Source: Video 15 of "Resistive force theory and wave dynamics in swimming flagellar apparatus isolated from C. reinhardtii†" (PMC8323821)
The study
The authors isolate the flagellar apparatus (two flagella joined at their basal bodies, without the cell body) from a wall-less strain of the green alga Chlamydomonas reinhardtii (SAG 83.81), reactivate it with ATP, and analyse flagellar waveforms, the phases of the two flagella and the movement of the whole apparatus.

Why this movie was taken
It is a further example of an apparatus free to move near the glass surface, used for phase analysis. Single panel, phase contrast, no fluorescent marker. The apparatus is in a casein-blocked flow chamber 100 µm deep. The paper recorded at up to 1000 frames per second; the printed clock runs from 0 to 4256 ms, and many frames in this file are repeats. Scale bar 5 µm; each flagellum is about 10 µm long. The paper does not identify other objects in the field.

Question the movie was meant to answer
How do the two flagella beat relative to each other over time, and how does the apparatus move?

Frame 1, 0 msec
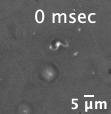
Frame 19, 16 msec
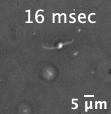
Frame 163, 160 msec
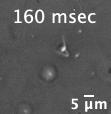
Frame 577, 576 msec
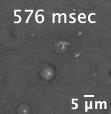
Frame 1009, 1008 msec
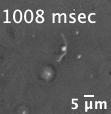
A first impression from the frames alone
Two stable beat rates near 3:4, without lasting locking in a pair still joined at the base. Seen in frames: one axoneme folds about every 43-48 ms and the other hooks about every 33-35 ms through five body rotations, and poses alternate between mirror-like (1008 ms) and strongly mismatched (976, 1920, 3408 ms). Established knowledge: linked flagella in intact cells usually synchronise, and cis and trans axonemes can differ in intrinsic rate. Inference: the basal link, base motion and fluid together are too weak to overcome this mismatch, or the link was damaged in isolation. It is also open whether the phase difference advances evenly or lingers near mirror-like poses, which would reveal residual coupling.

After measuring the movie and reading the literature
Joined flagella beat at different rates, without locking
In one isolated pair of algal flagella still joined at the base, one beats about 21 and the other about 29-31 times per second and no lasting lock was found over four seconds, as the source paper already reports for ten similar pairs.

The cause of the mismatch and the strength of coupling are untested: the movie has no perturbation, no marker for either basal body, and the intact-cell control failed. What is seen concerns one apparatus.

Its two flagella beat at different rates. My first phase slopes used separate frequency bands, which builds in a difference, so I repeated the measurement with the same band and no period limits. Folds of one flagellum then came every 47.8 ms (N=64) and of the other every 34.4 ms (N=87), and the second was faster in 9 of 9 readable windows. That agrees with the first reader's estimates by eye. Spectral peaks differed by more than 4 Hz in only 6 of 9 or 5 of 9 windows, depending on the signal; in 2 or 3 of 9 they coincided. The slower flagellum moves the base and so leaks into the faster one's signal, which probably explains this but is not proven. The ratio is about 0.68-0.72; 'near 3:4' is loose and no 3:4 order was found.

No lasting lock was found. With the radial signal, phase order stays below surrogates (0.112 against 0.246). With distal brightness it is above them (0.351 against 0.247). Uncoupled synthetic pairs with leakage reach similar values, so this does not establish coupling, but a weak phase preference remains possible. Of five short pauses in drift, four fall where the body turns and the beat is poorly seen; one, 16 ms long, does not. The question of lingering near mirror-like poses therefore stays open; I withdraw my earlier upper bound on coupling.

Phase drift of unequal oscillators is the plainest reading. The mismatch resembles the 30-40% cis/trans difference cited for reactivated cells, yet neither flagellum is identified, and a link damaged during isolation would look the same.

The source paper already says this: ten of ten tabulated isolated pairs are mismatched and unsynchronised, with spectra in Fig. 1, linear drift in Fig. 4 and Fig. S5, and a tabulated pair at 20.8 and 27.7 Hz. Two of four other movies opened show two rates. Fig. S5 belongs to file s006, so this movie is probably Video 16, the 3D tumbler, which the authors show without a phase trace. Rates for that tumbling pair are all that is added.

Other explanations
Fibre damaged in isolation: compatible with drift, not testable here, about 0.3; Hyams and Borisy, as cited by the source, saw over 70% of anchored apparatuses synchronous. Weak residual coupling with phase preference: distal R leans this way, leakage explains it equally, about 0.2, compatible with drift. Equal rates distorted by projection: interval difference in 9 of 9 windows at several orientations argues against; under 0.05. Long plateaus with slips: longest stretch below 2 Hz drift is 56 ms, under 0.05, though brief plateaus in out-of-plane stretches cannot be seen. 3:4 lock: not above surrogates, under 0.05. Aliasing: both rates far below 62.5 Hz, under 0.02.

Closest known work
Nearest: PMC8323821 (source, opened in passages and figures): same preparation and same result, on near-planar swimmers. Left as new: only rates for one tumbling pair. PMC3973360 (opened in passages): cites 30-40% faster trans flagellum in reactivated models; intact cells mostly synchronous with slips. PMC11098555 (opened in passages): intact cells, model rates 45 and 65 Hz, strong basal coupling keeps them synchronous. PMC7017343 (opened, matches mostly references): context only. Hyams and Borisy not opened.

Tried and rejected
Axis tracker that swapped sides, and debris in side B (corrected in 16). Pooled spectra wandering 19-24 Hz with body rotation. Separate-band phase slopes as proof of unequal rates. Beat-period coupling tests, unreliable on uncoupled synthetic data. My earlier 2-4 Hz coupling bound and 'no detectable dwell', withdrawn because they rest on one noise model and leaky signals. Removing the A-locked part, which also hides true locking. Intact-cell control.

